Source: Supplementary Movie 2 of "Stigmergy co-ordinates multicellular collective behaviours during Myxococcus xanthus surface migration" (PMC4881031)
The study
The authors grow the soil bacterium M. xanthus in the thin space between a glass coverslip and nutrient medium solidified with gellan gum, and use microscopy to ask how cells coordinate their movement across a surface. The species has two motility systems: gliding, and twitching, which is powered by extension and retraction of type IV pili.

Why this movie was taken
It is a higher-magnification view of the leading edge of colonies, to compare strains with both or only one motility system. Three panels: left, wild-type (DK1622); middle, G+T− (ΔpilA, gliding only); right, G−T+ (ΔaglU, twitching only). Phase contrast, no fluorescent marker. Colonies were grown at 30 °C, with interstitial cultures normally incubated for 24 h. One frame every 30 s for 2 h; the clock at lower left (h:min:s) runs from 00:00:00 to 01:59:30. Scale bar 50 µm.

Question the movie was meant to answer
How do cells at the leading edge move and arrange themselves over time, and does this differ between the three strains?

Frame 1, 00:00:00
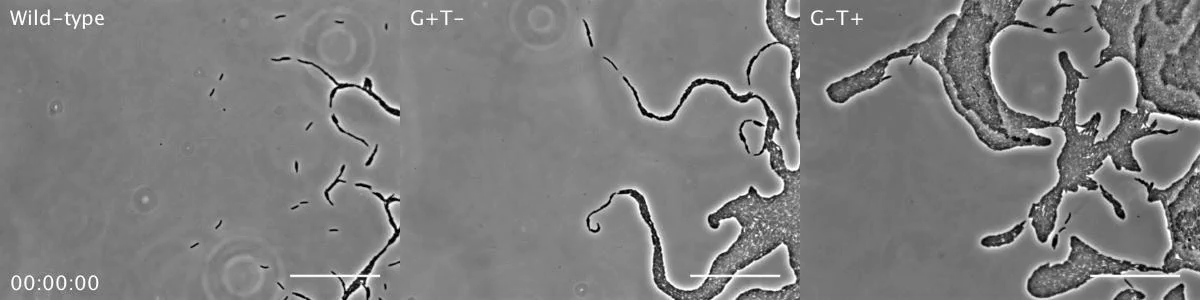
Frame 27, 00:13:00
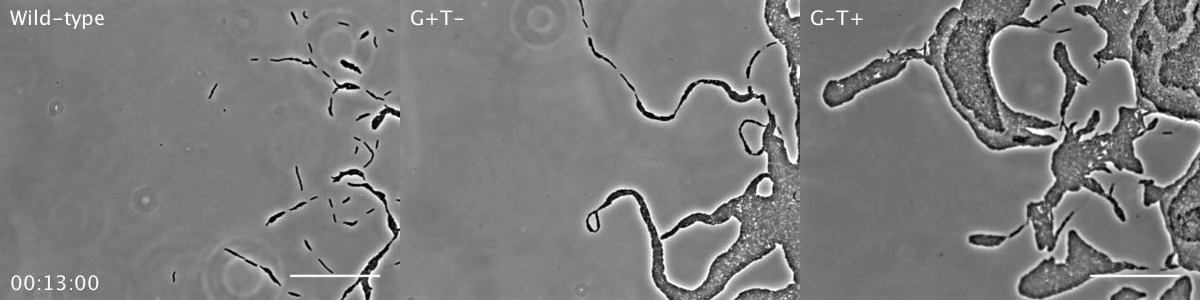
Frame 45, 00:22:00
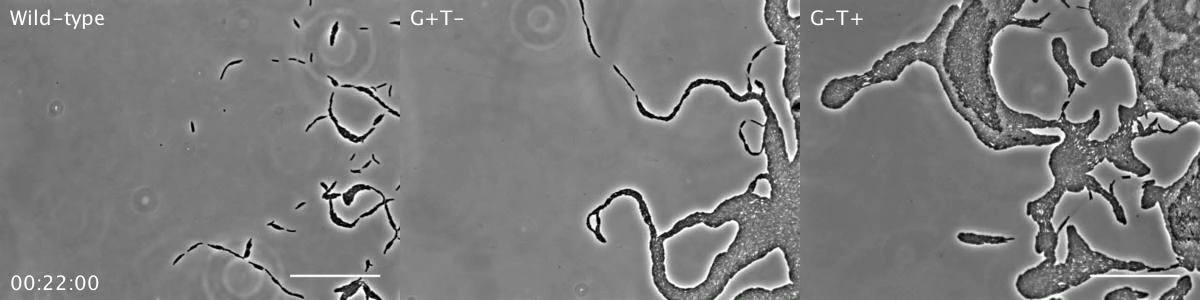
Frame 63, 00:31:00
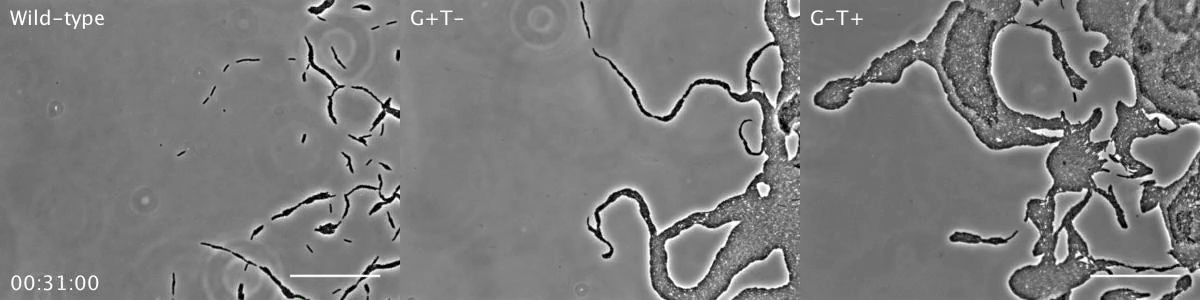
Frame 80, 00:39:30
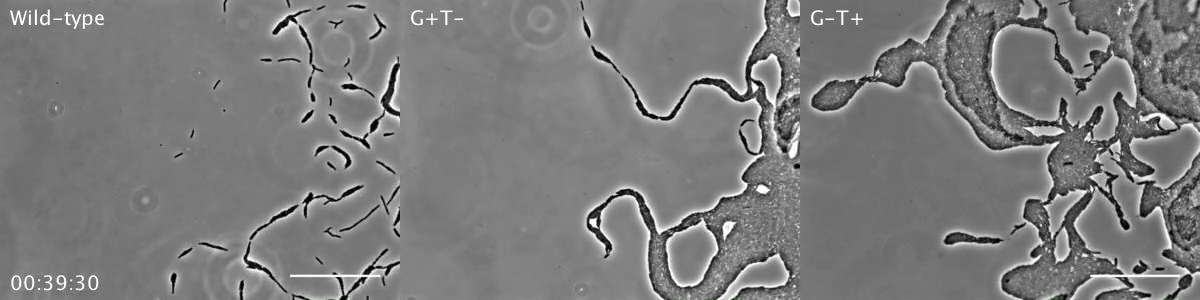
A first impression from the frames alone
Twitching-only bridge appears to grow along a faint phase-dark strip that was there first. Seen: a faint diagonal strip crosses this gap in the early close-ups. Loose rods lie on it and move along it (frames 21-48). The strand that grows from about 00:25:00 lies on the same diagonal (frame 55) and becomes a thick, lasting bridge. The notes mention the strip and the strand but do not link them. Known: slime-following is discussed mainly for gliding, while pili can bind exopolysaccharide. Inference: deposited material may guide pilus-driven cells without working gliding machinery and decide where bridges form.

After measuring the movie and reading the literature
Twitching raft tips can turn onto old trails
In a Myxococcus strain that can only twitch, the tip of a cell raft changed direction when it met a faint track already on the surface and grew along it to form a bridge to its neighbour, although other bridges formed where no track could be seen.

What cannot be tested comes first: these movies hold no strain lacking exopolysaccharide and no stain in this field, so what steers the cells stays open.

Myxococcus xanthus lacking working gliding machinery moves by type IV pili, normally as rafts of touching cells. The first reader suggested that one raft bridge grew along a strip already on the surface. That is what the pixels show. The strip is a straight, static dark ridge, about 6.5 grey levels below its flanks against a pixel SD near 2, visible from frame 1, while a debris dot shows almost no drift. A pair of rods ran up it and back. They had withdrawn when the lower raft's tip reached it at frame 48. The tip had pointed up and to the left; the strand then ran up and to the right at about 46 deg, against 48.5 deg for the strip, with a mean offset of 0.3-0.4 px, and later thickened.

On a second trail a raft tip crept at about 0.3 um/min for over 11 minutes, met the trail at frame 60 and turned sideways along it within about a minute; another strand later used the other half. At a third site a broken strand left a diffuse mark and was bridged again. In all, 4 of 5 raft-trail contacts were followed. One raft front ran over a trail end without following it, and one junction waited about 18 minutes. Of 7 bridges inspected, 3 formed with no visible mark beforehand, though halos hide narrow gaps. An automatic entry test was mixed between movies. Movie 3 shows twitching cells shuttling on trails but no new bridge; Movie 1 cannot resolve trails.

So an existing trail can set the line of a bridge, but trails do not generally decide where bridges form. Lipid, exopolysaccharide and furrow all remain possible cues, and pilus pulling is inferred from the genotype.

The source paper already holds most of the idea. It reports dark trails and single twitching cells on them in this very panel (Supp. Figs 3C, 5A), stains such trails (Fig. 4), proposes that pili bind exopolysaccharide in them, and shows wild-type cells at a strand tip turning onto a trail (Supp. Fig. 4A). It does not link raft merging to trails or report turning in the twitching-only strain. Earlier work had cells following EPS trails and EPS organising twitching-only groups (PMC3016331). What remains is a small extension, from single twitching cells to raft tips, in one field of view.

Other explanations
1. Fixed optical or halo feature, about 3%: the strip is straight and static while halos move, and cells use it; the paper stains such trails.
2. Furrow only, about 25% as the main cue, not excluded: the paper maps furrows under the cell pattern and says furrow and matrix act together. Against a pure form: dark trails match lipid stain, and the paper ties furrows to phase-bright trails.
3. Pili pulling on neighbouring cells, the strip only marking a short line, about 10% for this strand: the paper finds faster movement within a cell length of a neighbour, and rods were beside the tip at frame 47. Against: the strand kept to the strip line across about 15 um of empty ground. For the third site, where rods stayed in the gap, and for bridges A-C, this rival is as good or better.
4. Coincidence, under about 5% for this strand: direction and offset both match and a second trail behaves alike.
5. The strip is the ghost of an earlier bridge being refilled: compatible; its origin precedes frame 1. The third site shows such refilling.

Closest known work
PMC4881031 (source, opened), the nearest: same strain, movie, trails and proposed pilus-exopolysaccharide mechanism for single twitching cells, and turning onto trails in the other two strains. Left as new: twitching-only raft tips turning onto a trail and leaving a bridge there.
PMC3016331 (opened, selected passages): gfp-expressing cells derived from DK1622 followed lectin-stained EPS trails on agar; A-S+ cells with EPS formed peninsulas and trails, EPS-minus cells did not; the authors have pili binding EPS on neighbours or in the slime trail coordinate groups. Differs in setting and, in the passages read, no bridge on a mark seen beforehand.
PMC4731782 (opened, selected passages): EPS-pilus binding keeps twitching cells 'on track'; cites Psl trails in Pseudomonas aeruginosa.
PMC4880591 (opened, selected passages): review, trail following and stigmergy through gliding slime.
PMC5253354 (search hit only): furrows direct twitching bacteria.
PMC4109411 (Psl trails): could not be opened.

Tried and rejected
Halo, fixed-pattern and drift artefacts: rejected. Automatic trail-entry test: mixed, detector includes mottle, not used as proof; in the main G+T- and WT panels it also gave no trail advantage beyond about 16 px and 12 px. Movie 3 for a new raft bridge on a trail: none; one cell reaches the raft at about frame 132. Movie 1: trails not resolved. The idea that trails decide where bridges form: rejected as too broad, since 3 of 7 inspected bridges had no visible mark, with the limit that halos hide narrow gaps. Movie 3's displayed clock advances about 1 s per frame against the stated 10 s, so no speeds were taken from it.

